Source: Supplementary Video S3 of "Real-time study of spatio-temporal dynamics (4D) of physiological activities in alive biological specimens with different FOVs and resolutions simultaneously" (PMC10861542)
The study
The authors build a light sheet microscope with a tuneable pulsed laser and two opposed detection arms, imaging one specimen at two magnifications at once. They test it on Drosophila embryos, HeLa cells and mouse embryos.

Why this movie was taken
To follow the tracheal system in a live, dechorionated Drosophila embryo, starting at late Stage 13. btl-Gal4 drives UAS-GFP in the tracheal system (green; colour bar 0-255 is intensity). Left: 11.11×, whole embryo. Middle: 22.22×, part of the embryo, seen from the opposite side. Right: branches traced in colour on a grey image, apparently of the dashed box; colours appear to mark branch types, but no key is shown. Recorded every 5 min; the printed clock runs 0 to 95 min. Scale bars 50 µm; those at 11.11× and 22.22× are drawn almost equally long, so treat sizes with caution.

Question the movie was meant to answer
How do the different tracheal branches behave over time, in the whole embryo and in one region?

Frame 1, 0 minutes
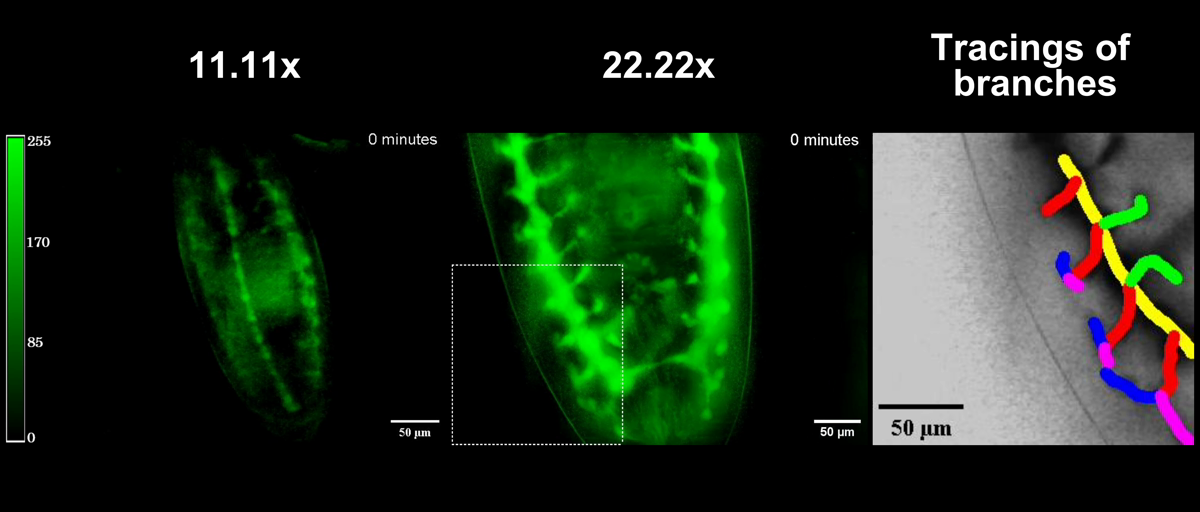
The tracheal system is the embryo's air-tube network, built from segmental clusters of epithelial cells. Other work shows that after invaginating these cells stop dividing, so branches form by migration, rearrangement and shape change. Tip cells follow Branchless/FGF through its receptor Breathless and pull stalk cells along, while specialised fusion cells join neighbouring segments. Here btl-Gal4 drives GFP mainly in tracheal cells, so the signal reports where they are and how they are arranged, not air filling or FGF signalling itself. The experiment asks how individual branches extend and connect over 95 minutes.

At the start, the paired dorsal trunks already run as thick, essentially continuous cords in the 22.22× view, as expected because neighbouring dorsal trunk branches fuse during Stage 13 (PMC8803062). The finer branches are less advanced: short processes, some with swollen ends, still project from the trunks. In the tracing, the yellow path is the dorsal trunk and the red segments are probably transverse connectives. The blue and magenta pieces are probably the two arms of the lateral trunk, with the last magenta piece perhaps a ganglionic or posterior branch. A wide gap separates the second and third segments' arms, while those of the third and fourth almost touch. The inward green branches could be dorsal or visceral.

The whole-embryo view also shows a thin beaded line along the body's midline. It does not overlie either dorsal trunk, so it is probably ventral midline glia, whose migration also needs Breathless (PMC3634451). The diffuse central glow is probably yolk or gut autofluorescence.

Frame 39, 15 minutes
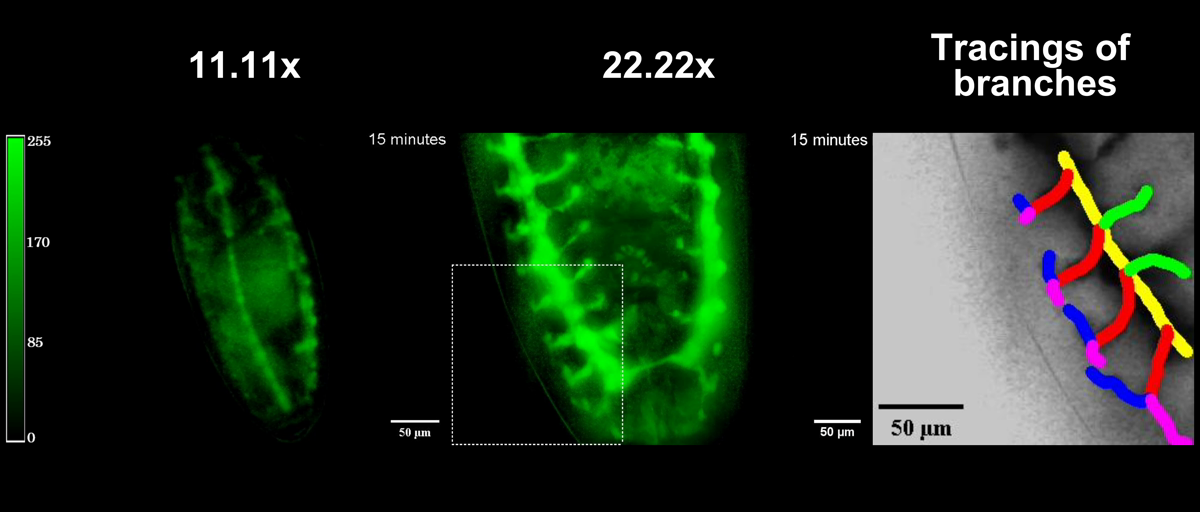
The lateral trunk is being assembled piece by piece: neighbouring segments send arms toward each other along the flank while the dorsal trunk stays a continuous cord. In the traced region, the gap between the second and third segments narrows steadily to about a tenth of its starting width, so that the facing arms almost touch at 15 minutes. The third and fourth segments' arms, nearly in contact at the start, draw apart by 10 minutes and almost meet again by 15, so that junction is not yet stable. The least advanced segment gains one arm by 10 minutes and an oppositely directed one by 15. Tip cells are probably migrating toward local Branchless sources and drawing stalk cells behind them, although improving focus could make thin tips appear suddenly.

The second and third transverse connectives lengthen by at least a quarter. The posterior parts of the two dorsal trunks also draw about a tenth closer together. In other work the trunks move dorsally together with the closing epidermis (PMC13260368), which would fit, although a slight roll of the embryo could look the same. The inward branches change shape with little net growth.

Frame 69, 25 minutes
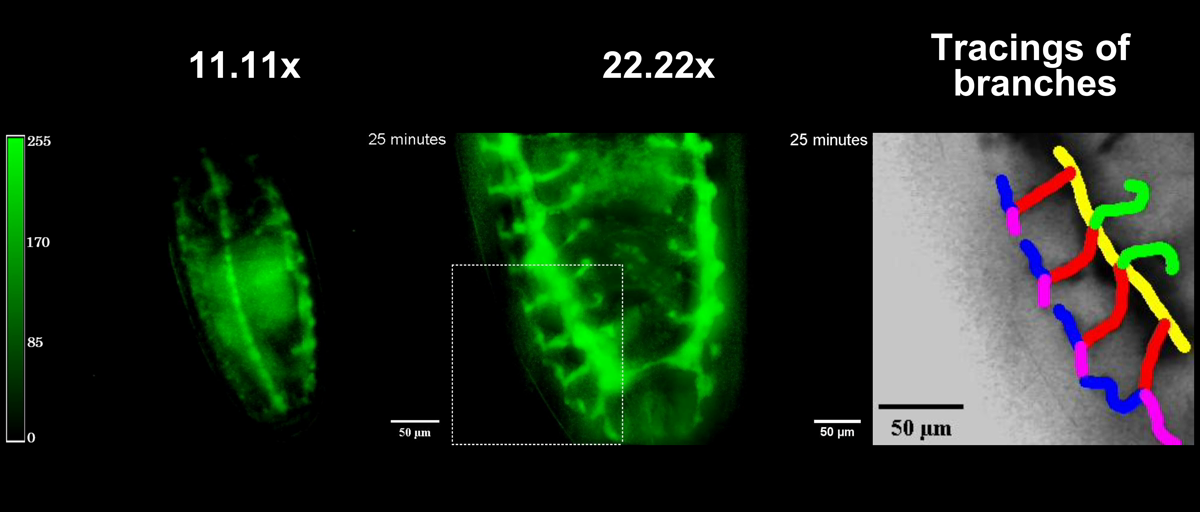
The lateral trunk is closing its gaps, with the youngest segment catching up fastest. The arms facing across the first and second segments grow toward each other, and the wide gap between them shrinks by about three-quarters, mostly by 20 minutes. The arms of the third and fourth segments part at 20 minutes and meet at 25. Those of the second and third do the reverse, touching at 20 minutes and slightly apart again at 25, so contact is not yet a stable fusion. In other work, fusion cells first explore with filopodia (PMC5117212), then gather E-cadherin at the contact before the lumens join (PMC5028017). Repeated touching would fit, but because two junctions flicker by less than a branch's width, tracing error is at least as likely.

The first transverse connective lengthens and straightens, probably under pull from the advancing lateral cells. The inward branches now grow as they curl into hooks: the first lengthens by about two-fifths and the second by roughly a seventh, so their tips are advancing and turning at once, perhaps tracking a local cue. The dorsal trunk keeps its form. The stronger glow between the trunks is diffuse, so it probably comes from yolk or gut rather than new tracheal branches.

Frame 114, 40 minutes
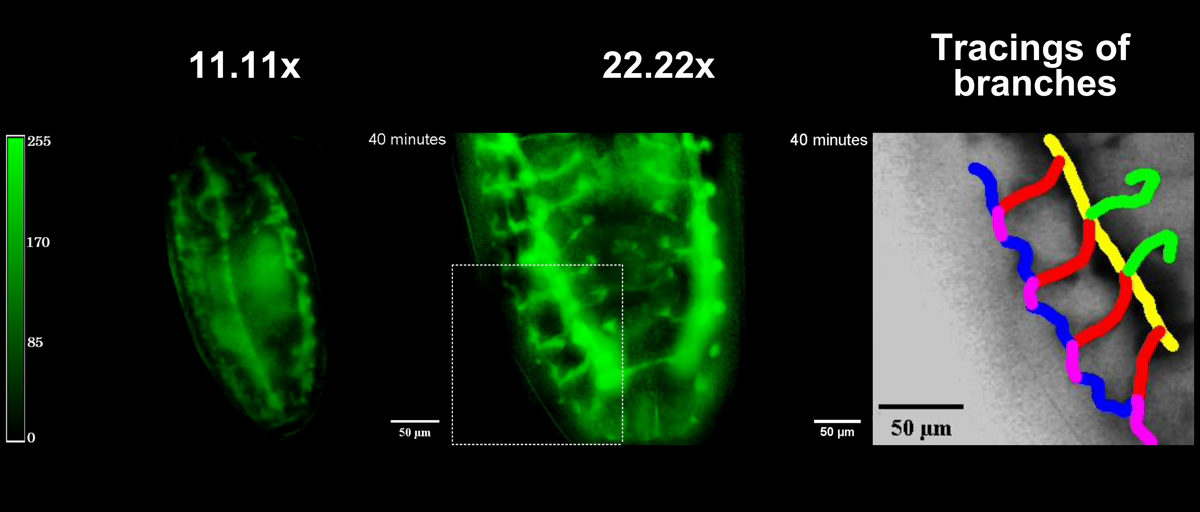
The lateral trunk becomes a continuous chain across the traced segments: the second and third segments meet by 30 minutes and stay joined, and the first and second close their last small gap by 40. Persistence over three time points makes the second-to-third contact look more like stable adhesion than the brief touch at 20 minutes. The GFP images agree, with the dorsal trunk, transverse connectives and lateral trunk now framing nearly closed windows.

Both sets of arms contribute, but unequally: the blue ones on the first three segments lengthen most and bend toward the facing magenta ones, of which the first and third grow modestly and the second hardly at all. Fusion cells at both fronts are probably migrating while stalk cells stretch and rearrange behind them. In other work, E-cadherin gathers at the contact before the lumens join (PMC5028017); cytoplasmic GFP cannot show whether the lumens are connected.

The first segment's free arm also lengthens by 35 minutes, probably toward a neighbour beyond the traced region. The first inward branch keeps growing, gaining about a quarter in length, much of it in its hooked end; the second adds little. The dorsal trunk stays continuous.

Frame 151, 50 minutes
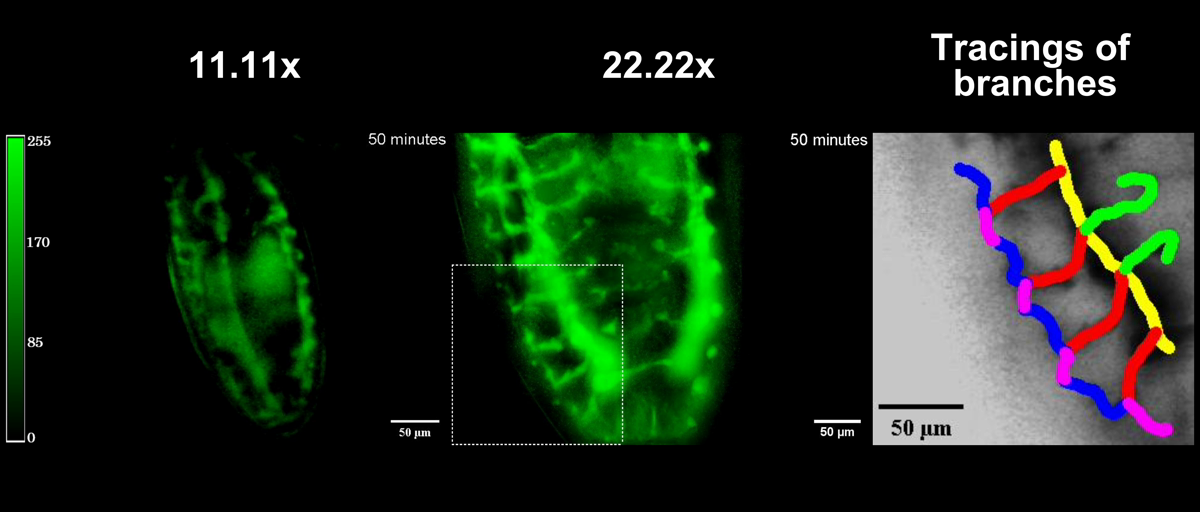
The lateral trunk has moved from joining to tightening: every junction between the traced segments holds at 45 and 50 minutes, so the newest contact now looks as stable as the others. The joined chain also shifts slightly away from the dorsal trunk. The first transverse connective kinks at 45 minutes, then spans the wider gap as a straighter line at 50, when the lateral stretch between the third and fourth segments is also less kinked. Tension shared along the linked epithelium probably pulls out slack as stalk cells elongate and rearrange, although drift, a slight roll of the embryo or dorsal movement of the trunk itself could add to the shift.

The two unjoined end arms still reorient. The first segment's bends farther outward, while the fourth segment's swings toward the midline without clear lengthening, consistent with tip cells steering.

The dorsal trunk stays continuous. The inward branches remain hooked, but the first is still extending, by about a seventh over these ten minutes, so its tip cell is probably still migrating while the lateral trunk has finished joining.

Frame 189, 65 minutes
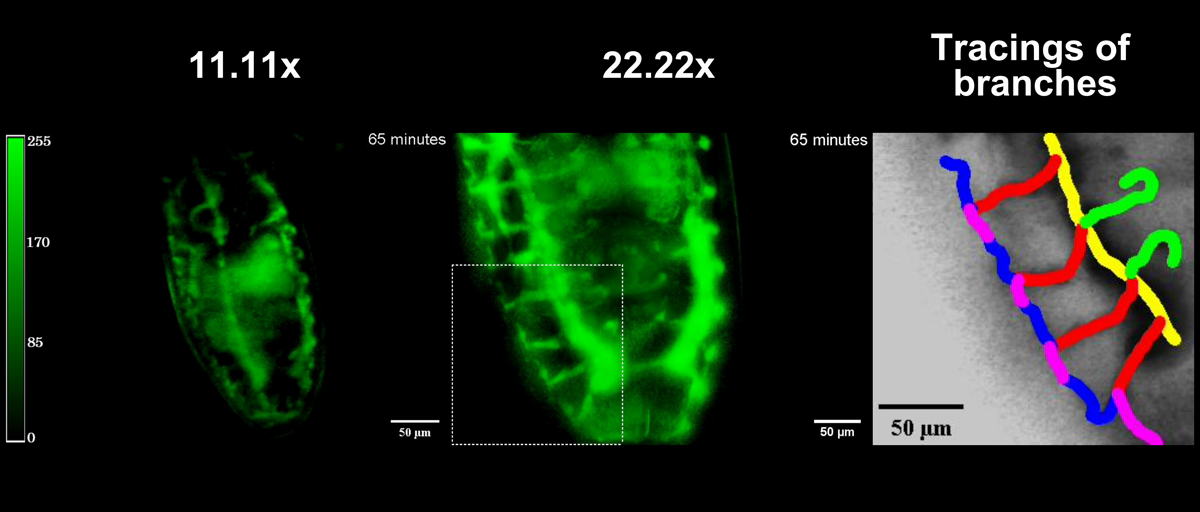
The lateral trunk holds as one chain while the tissue around it stretches. All three traced junctions hold through 65 minutes, and at that last time point the magenta pieces, which stood at an angle to their blue neighbours, lie nearly in line with them across the first three segments. The lateral trunk moves farther from the dorsal trunk. The first transverse connective lengthens by about a fifth across the wider gap, and the second and fourth more modestly; their stalk cells are probably elongating and rearranging under shared tension. Body-wall movement, or dorsal movement of the trunk with the epidermis as described in other work (PMC13260368), could contribute. The stretch between the third and fourth segments sags again, so tension is uneven.

The fourth segment's free arm lengthens quickly by 55 minutes, by about two-fifths, and then stays at the edge of the traced region, probably led by a migrating tip cell. A thin strand already spanning the midline between the dorsal trunks persists, its base broader on one side, perhaps a dorsal anastomosis. The first inward branch, which had been growing, pauses as a hook, while the second changes little.

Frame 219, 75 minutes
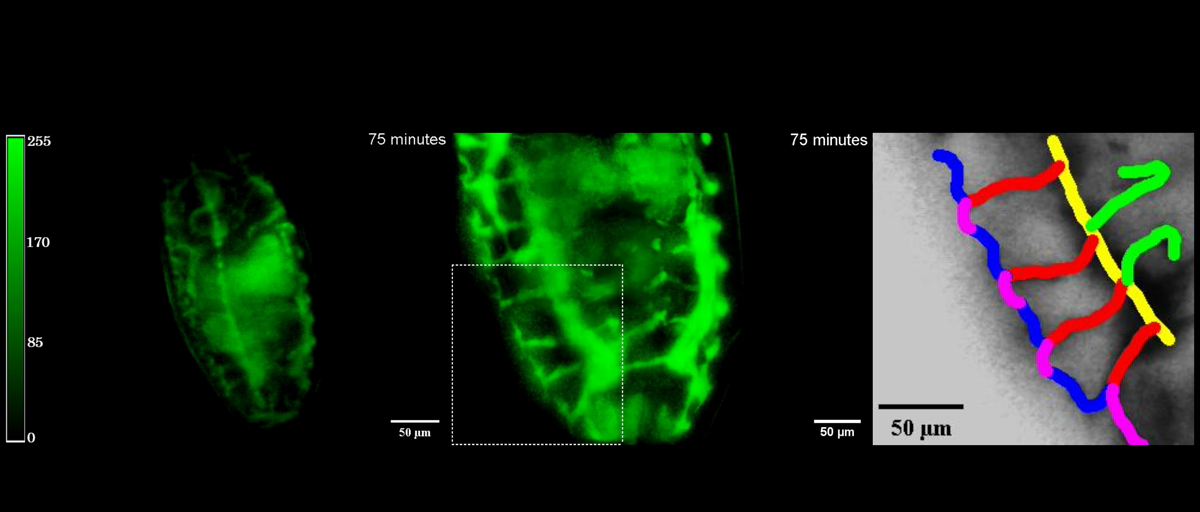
The tracheal network is now changing most on its inner side, as its outer joined chain holds. The first traced inward branch straightens its stalk and its bend moves a little toward the midline, while its tip still folds back; the second lifts farther from the dorsal trunk. Both gain roughly a tenth or more in length, so growth resumes after the pause, with tip cells probably pulling the stalks taut.

By 75 minutes, oblique strands stand out between the posterior dorsal trunks, consistent with dorsal branches approaching the midline. They were already faintly present at 65 and 70 minutes, and they sharpen together with the midline strand and the trunk on that flank, so a shift of focus explains their prominence better than sudden growth. Fusion is not established; in other work, dorsal branches meet and fuse late in Stage 15 (PMC5117212).

The dorsal trunk loses its kink and the second transverse connective unbends where they meet at this one time point, perhaps because tension is redistributed. The lateral trunk keeps all three junctions and edges farther outward, while its magenta pieces tilt out of line with their neighbours again.

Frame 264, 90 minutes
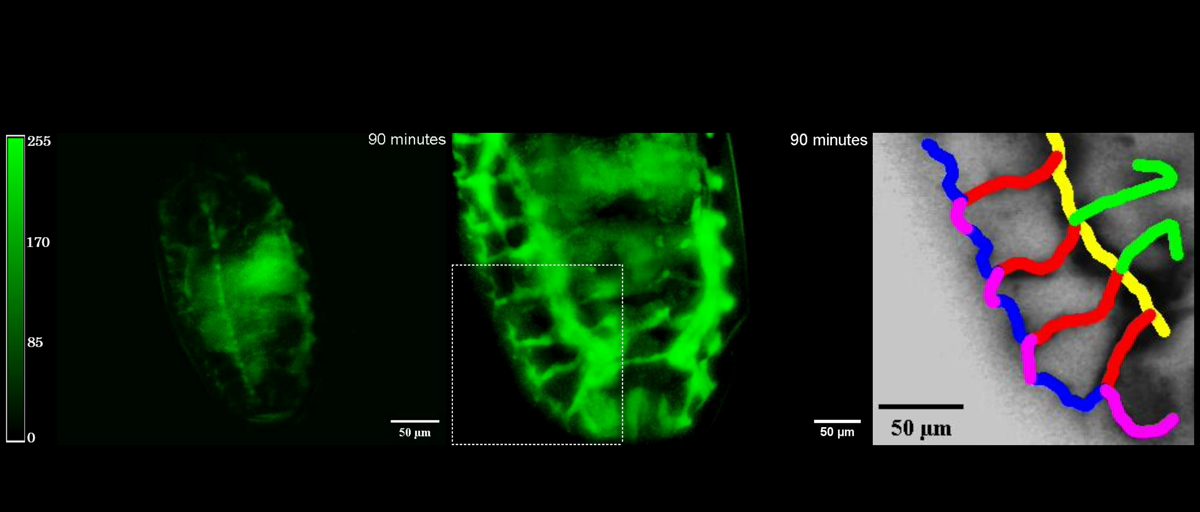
The last free arm is now turning most: the fourth segment's arm swings from pointing rearward to curling toward the midline, gradually until 85 minutes, then sharply by 90, when its tip hooks back up. A tip cell is probably following a local cue. A ganglionic or posterior branch would fit, but the arm earlier ran past the traced edge, so its growth cannot be judged.

The first inward branch extends in two steps. Its stalk lengthens by 80 minutes and again by 90, about a quarter in all, while its folded tip first lengthens slightly to 85 minutes and shortens only by 90. Its cells are therefore probably adding length at first, and then partly unfolding the tip into the stalk. The bend moves toward the midline, but about half of the gain comes from the branch's base moving outward with the dorsal trunk, where the second transverse connective also attaches. The dorsal trunk's bend there returns by 80 minutes and persists.

All three lateral junctions hold. The whole-embryo view loses its flank branches while its background brightens, but the branches remain intact at higher magnification, so this is an imaging change rather than tracheal loss.

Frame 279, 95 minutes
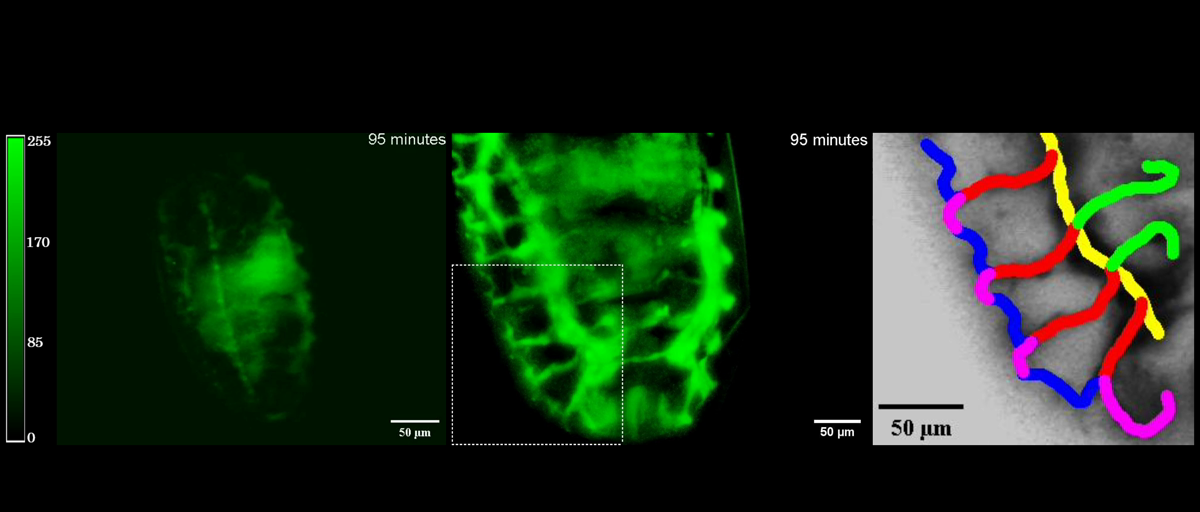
The final interval ends with a joined lateral trunk that still flexes, while its last free arm keeps turning. The fourth segment's arm curls farther into an open hook, its tip swinging back toward the dorsal trunk. It lies wholly within the traced region at both 90 and 95 minutes and lengthens by about a quarter, consistent with a tip cell steering and drawing stalk cells along, although focus or tracing could exaggerate the gain.

All three lateral junctions hold, so the contacts made by 40 minutes last to the end. The second transverse connective loses its dip, but the magenta pieces bow outward and the last lateral stretch sharpens into a V, so slack is being redistributed rather than removed. Parts of the dorsal trunk shift outward too, suggesting shared tissue movement or drift.

The first inward branch's folded tip shortens again, and its stalk now arches with little lengthening, so its extension has nearly stopped. Midline fusion remains unproven, and GFP cannot show whether the joined lumens are open.

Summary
The Drosophila tracheal network forms when segmental epithelial clusters send out branches and selected branches fuse. Other work shows that this happens without cell division: FGF-guided tip cells lead, stalk cells rearrange, and fusion cells join neighbouring segments. Here btl-driven GFP shows where tracheal cells lie, not whether their tubes are open.

At 0 minutes the dorsal trunks were already nearly continuous, while the probable lateral trunk was in pieces. The least advanced traced segment had only a short transverse connective, and gained two lateral arms by 15 minutes. Facing arms then met: third to fourth segment by 25 minutes, second to third by 30, and first to second by 40. All three junctions held to 95 minutes.

The transverse connectives lengthened from the start and went on lengthening after the joining; the first roughly doubled. The lateral trunk meanwhile moved away from the dorsal trunk. Shared tension is one likely cause. The posterior dorsal trunks also drew about a fifth closer together, which fits the dorsal movement of the trunks with the closing epidermis seen in other work (PMC13260368), though drift or a roll of the embryo could contribute. The inward branches grew as well as hooking: the first lengthened to more than twice its starting length, mainly from 15 to 50 minutes and again after 65, and the second by about half. The fourth segment's free arm curled into an open hook by 95.

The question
The movie answers partly. Branch types behave differently: the dorsal trunk persists and flexes, transverse connectives lengthen, lateral arms grow and join, and inward branches grow while bending and turning. The tracings show this best at 0, 25 and 50 minutes for joining, and at 75 and 95 for later reshaping. The 22.22× view supports it, as gaps along the flank become framed windows by 50 minutes.

The whole-embryo view adds less. Its prominent early midline line does not overlie a dorsal trunk and is probably midline glia, only one trunk is clear at 0 minutes, and the view later becomes too diffuse or dim to follow fine branches, so embryo-wide timing remains unanswered. Branch identities are inferred without a key, and one embryo and hand tracings limit certainty. Lumen connection cannot be judged.

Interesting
1. The second and third segments' arms touched at 20 minutes, separated slightly at 25, and stayed joined from 30; the third and fourth segments' arms also approached and parted before settling. Fusion cells may test contacts before stabilising them. Confidence is low because the gaps are smaller than a branch's width and traced by hand. Faster imaging of membrane and E-cadherin reporters in fusion cells could test this.

2. Joining progressed from the fourth traced segment toward the first, and the blue arms generally grew more than the magenta ones facing them, although both lengthened. Segments may differ in developmental timing, and facing arms in motility. Confidence is moderate for the order here, low for its generality. Tracking labelled nuclei in both arms across several embryos, alongside a Branchless reporter, would help.

3. A thin strand already crossed between the posterior dorsal trunks at 0 minutes, although dorsal branches normally fuse only late in Stage 15 (PMC5117212). Thicker oblique strands, faint at 65 to 70 minutes, sharpened by 75 with a focus change. The thin strand could be an early tracheal bridge or cells at another depth. In larvae, the posterior anastomosis between the trunks contains cells that never showed a btl-Gal4-driven marker (PMC7056964), so its identity is uncertain. Confidence is low. Full z-stacks with tracheal nuclear and lumen markers could distinguish these.

